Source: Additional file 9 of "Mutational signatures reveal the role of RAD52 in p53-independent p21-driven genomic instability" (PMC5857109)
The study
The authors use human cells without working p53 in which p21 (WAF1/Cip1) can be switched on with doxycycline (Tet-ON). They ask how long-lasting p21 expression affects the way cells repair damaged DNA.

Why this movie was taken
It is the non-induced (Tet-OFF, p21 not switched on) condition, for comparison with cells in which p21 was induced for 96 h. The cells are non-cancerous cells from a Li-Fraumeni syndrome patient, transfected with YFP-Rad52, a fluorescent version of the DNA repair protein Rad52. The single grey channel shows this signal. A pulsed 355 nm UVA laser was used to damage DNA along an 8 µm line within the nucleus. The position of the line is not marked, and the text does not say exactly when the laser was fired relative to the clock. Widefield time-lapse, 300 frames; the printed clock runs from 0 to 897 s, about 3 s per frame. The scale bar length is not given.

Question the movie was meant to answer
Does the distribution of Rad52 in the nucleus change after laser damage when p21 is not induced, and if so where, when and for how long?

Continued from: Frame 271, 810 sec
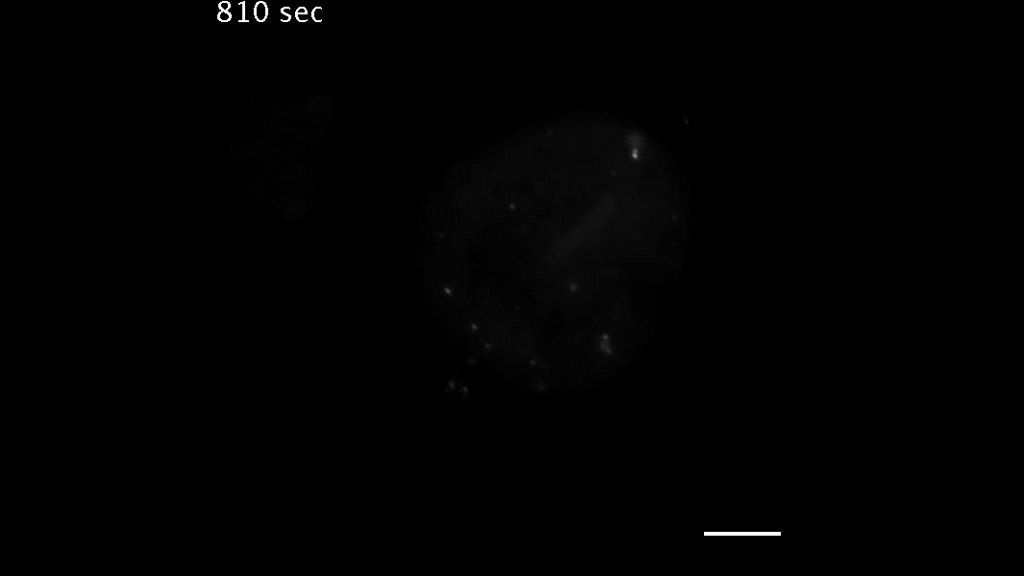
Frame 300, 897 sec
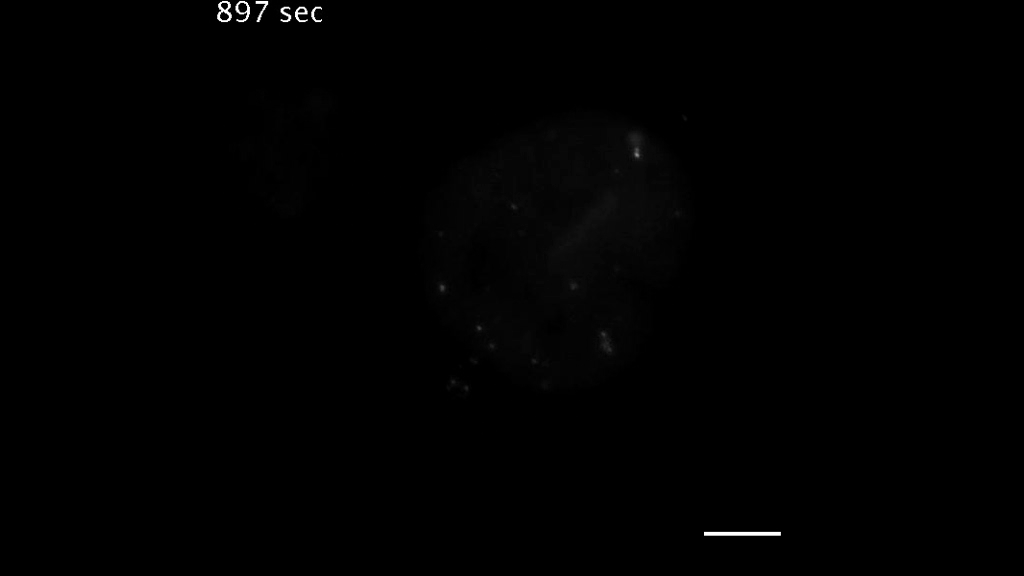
The larger nucleus is still holding Rad52 on its laser track as the movie ends, about 200 s after the second strike. The line stays continuous and broad, and does not fade although the nucleus as a whole dims further; by the same delay the first wave had lost about a third of its contrast. Its centre now lies mostly on the older track rather than under the second beam. Most of the lasting Rad52 is therefore probably binding DNA damaged by the first hit and perhaps already resected, with bleached molecules being exchanged or new ones added. Fresh damage may still contribute along the flank, which would help to keep the line broad. The nucleoplasm is now so dim that the line's exact contrast means little.

The track forms no separate foci, and the older foci persist with only slight shifts, so the stable assemblies and the track remain distinct. With p21 off, this nucleus therefore shows quick, partly transient Rad52 recruitment followed by lasting binding, though the second strike complicates the late timing. The smaller nucleus never shows a line, so the response is not uniform between cells.

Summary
Rad52 is held in reserve as a mobile nuclear pool, and damaged DNA captures it by binding. At 0 s the larger nucleus contains this pool plus older foci, which probably mark spontaneous damage. Apparent laser hits bleach a band in the smaller nucleus at 15–18 s and in the larger one at 21–24 s. Diffusion refills most of the larger nucleus's band within 6 s, and Rad52 exceeds its surroundings in a line by 33 s, strongest from about 50 to 80 s. The line then loses about a third of its contrast, levels off near 200 s and persists as a broad streak to about 400 s. From then to 693 s it becomes clearer. Older foci blur over the same minutes, so focal drift explains part of this; but Rad52 summed across the track rises by more than a third between about 285 and 680 s while the nucleus dims, so a net gain is likely, perhaps as resection exposes single-stranded DNA. A second strike at 696 s erases the line. It falls at the same place in the field, but the nucleus has drifted, so the beam passes along the track's flank. Rad52 returns by 708 s, first displaced toward the new beam, then mostly on the older track, where it remains at 897 s.

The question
The movie answers the question partly. With p21 off, Rad52 does redistribute in the larger nucleus: it gathers on a diagonal track absent at 0 s, about 9 s after the apparent hit, and is plain at 45 s. It stays visible, weakest near 200 s and clearer by 693 s, so the response lasts at least 11 minutes; it is still present at 897 s after the second strike, and its end is not seen. The early rise and partial fall are well supported; the later increase is likely but exaggerated by focus, and the second strike complicates the late timing. The smaller nucleus forms no visible line. One responding nucleus cannot establish what is typical. In the companion movie of a p21-induced cell of the same kind, Rad52 also forms a line within about 9 s of bleaching and then fades, so quick capture is not unique to either condition; single cells with different Rad52 levels cannot show p21's effect.

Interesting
1. Rad52 binding may have two phases. Other human cells show the same pattern at laser tracks: a first wave within about a minute that needs transcription but not EXO1, then a slower, EXO1-dependent one [PMC10516656]. I am confident of the early, partial transient here, and moderately of the second phase. Z-stacks after a single strike, with transcription, PARP and resection inhibition and labelled RPA, would test this.

2. The second strike probably made fresh breaks beside the old track. Rad52 appeared toward the new beam within about 12 s, and the balance then moved back to the older track, as if the new site repeated the brief first wave while the old one held Rad52 for longer. The displacement is clear, but the overlapping lines make this reading tentative. Two well-separated strikes in one nucleus, minutes apart, would test it.

3. The smaller nucleus bleaches but forms no line, and its band refills over tens of seconds to minutes rather than within seconds, so its Rad52 may be less mobile. It may instead have too little Rad52 or damage, or be in G1, where recruitment is weaker in other cells [PMC10516656]. Cell-cycle reporters, γH2AX staining and matched YFP-Rad52 levels would separate these. Rad52 foci away from the track, including two in a possible micronucleus, persist throughout; whether they are repair sites or overexpression aggregates needs DNA, RPA and γH2AX staining.

